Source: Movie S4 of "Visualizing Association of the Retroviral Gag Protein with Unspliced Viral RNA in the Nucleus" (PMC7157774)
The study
The authors use live-cell and fixed-cell imaging in cultured quail fibroblasts (QT6) to ask where in the cell the Gag protein of Rous sarcoma virus meets the viral RNA.

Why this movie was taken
It follows wild-type Gag and viral RNA in a living transfected cell. The cell expresses Gag-CFP, a proviral RNA carrying 24 MS2 stem-loops, a YFP-tagged MS2 coat protein that labels that RNA (both spliced and unspliced), and Sun1-mCherry, a marker of the inner nuclear envelope (blue, with a gray outline). The raw Gag and RNA signals are not shown here; white spheres are spots generated by software where the two signals overlap. A white circle marks the region of interest. Single confocal slice, one panel. Frames were taken about every 2 s; this is a short excerpt of a recording of about 10.5 min. The caption calls it 58 to 64 s, but the printed clock reads 0:02:37 to 0:02:40. Scale bar 2 µm.

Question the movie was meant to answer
Where are the spots relative to the nuclear envelope, and does the position of the circled spot change over time?

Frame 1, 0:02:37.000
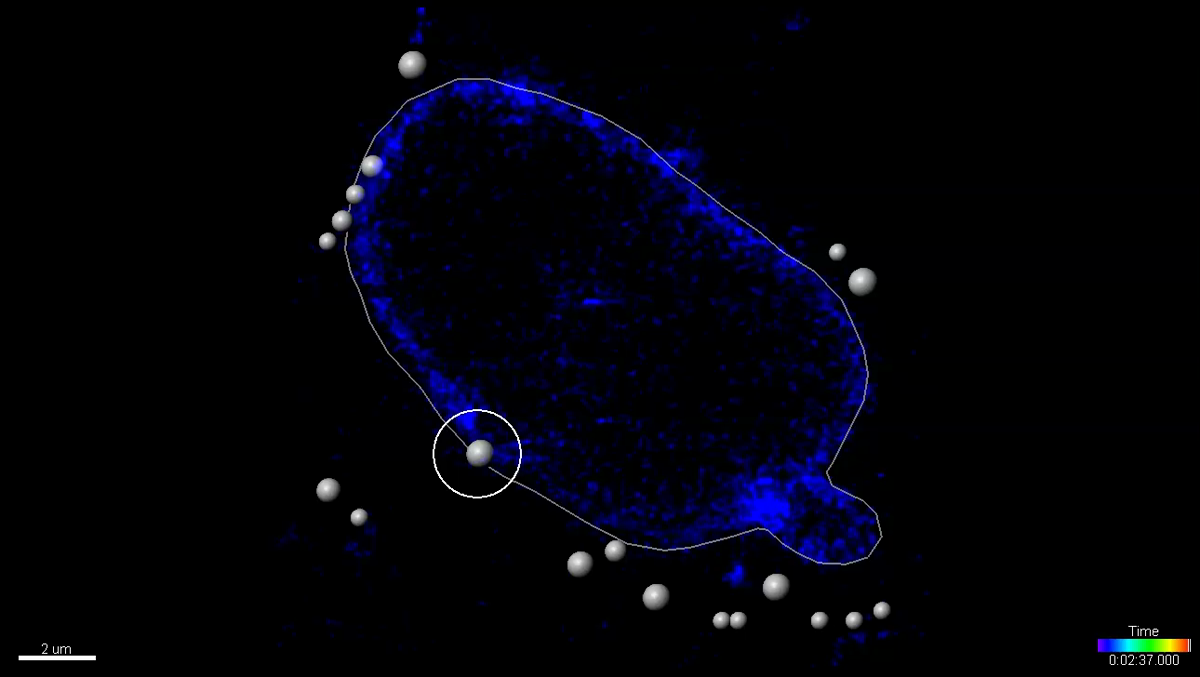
Rous sarcoma virus makes its full-length RNA in the nucleus, and this RNA serves both as Gag's mRNA and as the genome to be packaged. Gag is translated in the cytoplasm but, from other work, passes transiently through the nucleus, entering via importins and leaving via CRM1 [PMC3856414]. Its NC domain binds the packaging signal, so selection of the genome could begin in the nucleus, at the envelope or only in the cytoplasm. Each sphere marks Gag and MS2-tagged viral RNA too close to resolve, probably a ribonucleoprotein complex, although overlap alone does not prove binding, the tag also labels spliced RNA, and free coat protein adds background in the cytoplasm.

Sun1, an inner-membrane protein that helps link lamina to cytoskeleton, traces an elongated nucleus with a small lobe at one end and is concentrated at the lobe's neck. At this moment the circled complex sits on the drawn envelope line, its centre about 0.1 µm inside it but at the outer edge of the Sun1 band, which peaks 0.3 to 0.5 µm inside the line. A few overlaps lie on or just outside the envelope at the end away from the lobe, but the companion recording of the raw signals shows the cell edge pressed against the nucleus there and lined with Gag, so these are probably at the plasma membrane. One abuts the margin near the lobe and the rest lie outside the nucleus; none lies deep in the nucleoplasm in this slice. The circled complex could be crossing a pore, docked at the rim or lying just above or below it. One frame gives no direction, so the test is whether it next moves inward, outward or stays.

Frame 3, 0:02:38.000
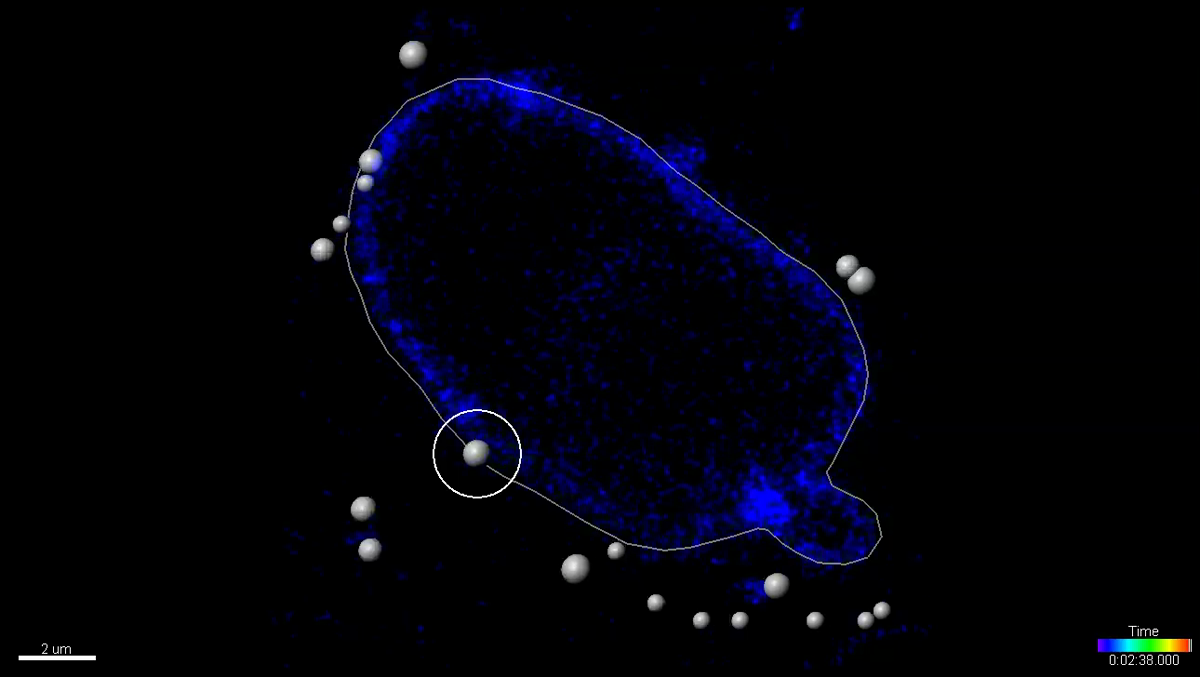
The circled complex stays at the nuclear rim: it shifts by less than 0.1 µm, slightly toward the cytoplasmic side and below what confocal imaging can resolve, so this is not yet export. Possibly it is tethered, perhaps at a pore. In other cells, mRNPs took from about 65 ms to several seconds to leave through a pore [PMC4159864], so docking and slow transit both remain possible. In the raw signals of the companion recording, Gag and RNA foci coincide here, which supports a real complex rather than a chance overlap of background.

Several other overlaps change place, but the Gag beneath them mostly does not. The pair nearest the circled complex is redrawn by up to about 1 µm while the underlying Gag patches keep their positions, so overlaps are being gained and lost there. The two by the nuclear flank close up within a Gag-rich strip at the cell edge, and those at the end away from the lobe are redrawn along another such strip. None of this needs motor transport, and none lies deep in the nucleoplasm. A small Sun1-positive body in the cytoplasm beside the lobe's neck does shift, by about 0.6 µm, probably a membrane structure carrying some of the expressed Sun1.

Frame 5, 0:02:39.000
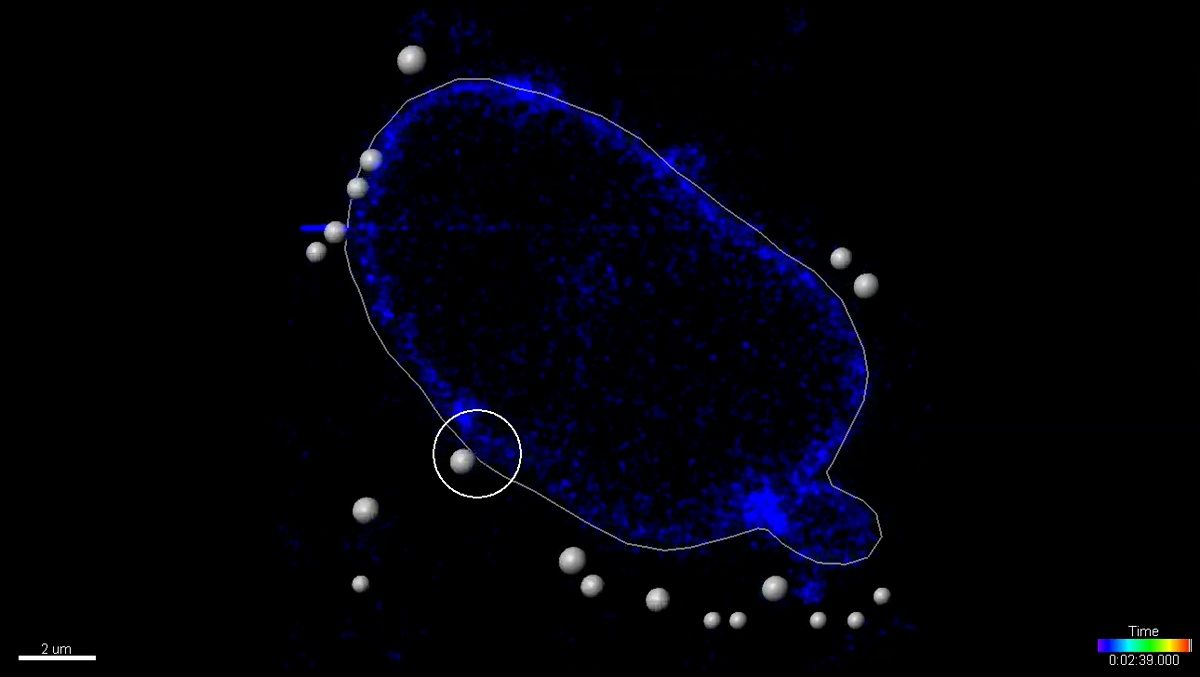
The circled Gag-RNA complex has left the nuclear rim for the cytoplasmic side. It moved about 0.4 µm, almost perpendicular to the envelope, in one frame interval, and its centre now lies about 0.4 µm outside the drawn outline while the Sun1 rim stays put. Gag and RNA moved together in the companion recording of the raw signals, so the sphere follows a real displacement. This fits the last step of export, with the complex released at the cytoplasmic face of a pore and diffusing away. If so, Gag met the RNA by the time it reached the envelope. However, the complex was never seen in the nucleoplasm here, and it began at the outer edge of the Sun1 band, so a cytoplasmic complex detaching from the outer face is not excluded.

Other overlaps change place just as far, but the raw Gag signal explains most of this without movement. The overlap at the lower margin disappears and another appears about 1 µm farther out, yet a Gag focus remains at the margin, so this is not one complex moving outward. The pair by the far flank is redrawn about 0.9 µm apart along the Gag-rich cell edge. The circled complex therefore stands out as a joint shift of both signals across the outline, although a step this small could still be diffusion. The cytoplasmic Sun1-positive body, if it is the same one, moves about 1.4 µm to lie under the lobe.

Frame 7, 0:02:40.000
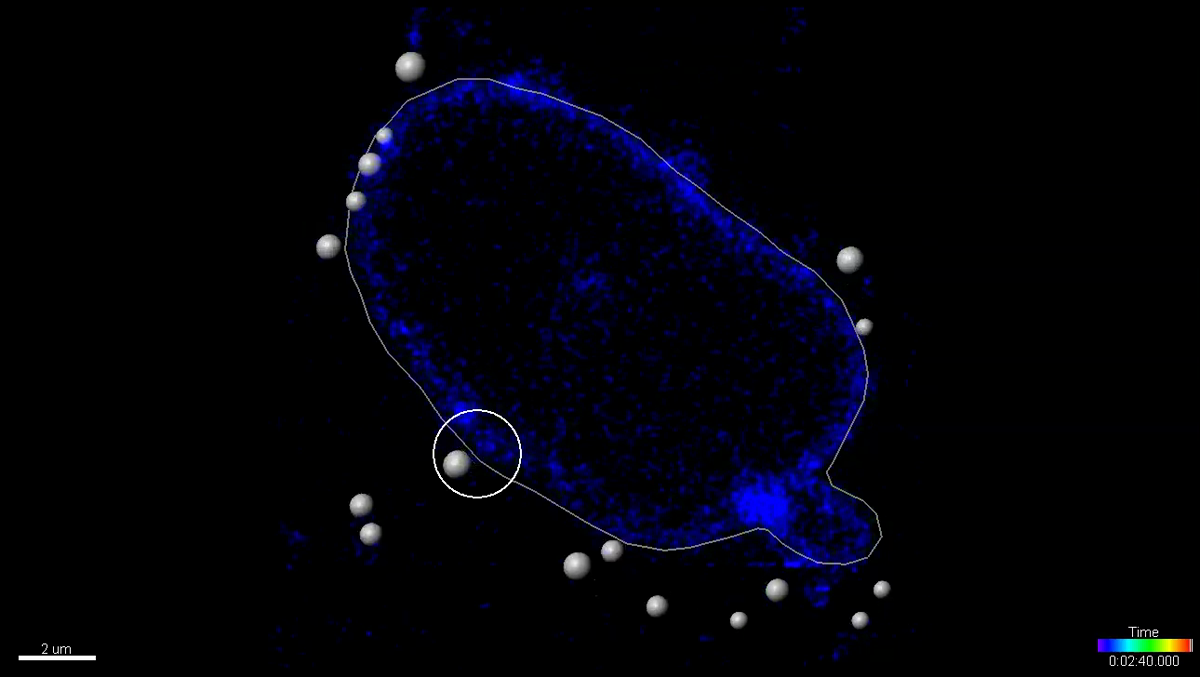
The circled Gag-RNA complex stays outside the nucleus, and its overlap edges farther out by less than 0.2 µm compared with about 0.4 µm in the previous step. Its centre now lies roughly 0.5 µm beyond the outline, with a narrow gap between sphere and line. In the companion recording the brightest Gag stays almost where it was while the RNA signal shifts outward, leaving their peaks about 0.3 µm apart. The two may be beginning to separate, or the complex may be stretched or moving in depth. This last step could equally be diffusion or localization error, but neither signal has returned to the rim. Late export, with release from a pore's cytoplasmic face followed by slower movement in crowded cytoplasm, remains a reasonable reading.

Other overlaps give little evidence of traffic. The one below the nucleus is drawn at the margin again, where a Gag focus was present in the raw signals even when no overlap was drawn, so it has reappeared rather than moved inward. The small one now touching the far flank has hardly any Gag beneath it and is probably a chance overlap. The excerpt shows a Gag-RNA complex moving from the rim into the cytoplasm, consistent with joint export, but it does not show where Gag first bound the RNA.

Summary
Rous sarcoma virus needs full-length RNA as its genome, and Gag selects that RNA by binding its packaging signal. From other work, Gag enters the nucleus and leaves through CRM1 [PMC3856414], so the two could meet before export. Here the Gag-RNA overlaps, some of them probably ribonucleoprotein complexes, lie along the Sun1-marked envelope or outside it; none lies deep in the nucleoplasm.

The circled complex sat on the envelope at 2:37 and had barely moved at 2:38. By 2:39 it had shifted about 0.4 µm onto the cytoplasmic side, and at 2:40 its overlap was less than 0.2 µm farther out, mainly because the RNA signal shifted. The Sun1 rim held its position, so the complex moved rather than the nucleus. Brief docking followed by release at a pore would explain this, but no pore is labelled. Each clock step is one frame and probably about 2 s of real time: the companion excerpt labelled 58 s earlier reads only 29 s less on the clock. Most other overlaps changed position, appeared or disappeared over Gag patches that stayed in place.

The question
The spots lie at the envelope, in the cytoplasm and, judged from the raw signals, along the nearby cell edge. The circled spot does change position. It is at the rim at 2:37 and 2:38, just outside at 2:39 and slightly farther out at 2:40, a net outward move of about 0.65 µm.

The movie answers where the spot is and whether it moves clearly, but supports nuclear export only partly. This is one complex in one confocal slice, never seen deep inside the nucleus, and it starts at the outer edge of the Sun1 band. The companion recording strengthens the case, because Gag and RNA shift together from 2:38 to 2:39. In the excerpt 58 s earlier, a circled overlap lay just inside the outline of what appears to be the same nucleus and moved onto it, but nothing links the two as one particle. Later work also reported Gag-RNA complexes crossing the rim into the cytoplasm [PMC12421996]. A cytoplasmic complex detaching from the outer face, or passing above or below the rim, would look similar.

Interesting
1. Some apparent envelope sites may be plasma membrane. At the end away from the lobe, the near-fixed rim spots lie on a continuous Gag strip where the cell edge meets the nucleus. Gag gathered for assembly at the plasma membrane would explain them better than docking at pores. By contrast, the overlap beneath the nucleus is present at 2:37 and 2:38, absent at 2:39 and back at 2:40, while a Gag focus persists there. Confidence is moderate; label nucleoporins and plasma membrane and track the raw signals in 3D.

2. Sun1 stays concentrated at the neck of the nuclear lobe, next to a very bright MS2-tagged accumulation; a weaker Sun1 patch adjoins a second accumulation at the far end. The bright core of the neck accumulation lacks Sun1 signal, so simple colour crosstalk is unlikely. A membrane fold, local distortion or overexpression could explain it. A Sun1-positive body also travels about 2 µm through the cytoplasm from the neck to beneath the lobe, if it is one body throughout. The enrichment is clear but its cause is not; stain lamins and endogenous Sun1, and detect the RNA directly.

3. Distinct viral RNA foci lie inside the nucleus in the companion recording without obvious Gag, and no sphere marks them. They could be transcription sites or RNA awaiting Gag or export. Confidence is low, because the tag also labels spliced RNA and a brief contact could fall between frames; detect unspliced RNA separately and image faster. The straight lower row of spheres should not be read as cell organization: bright Gag continues beyond it unmarked, so it is probably an analysis boundary.

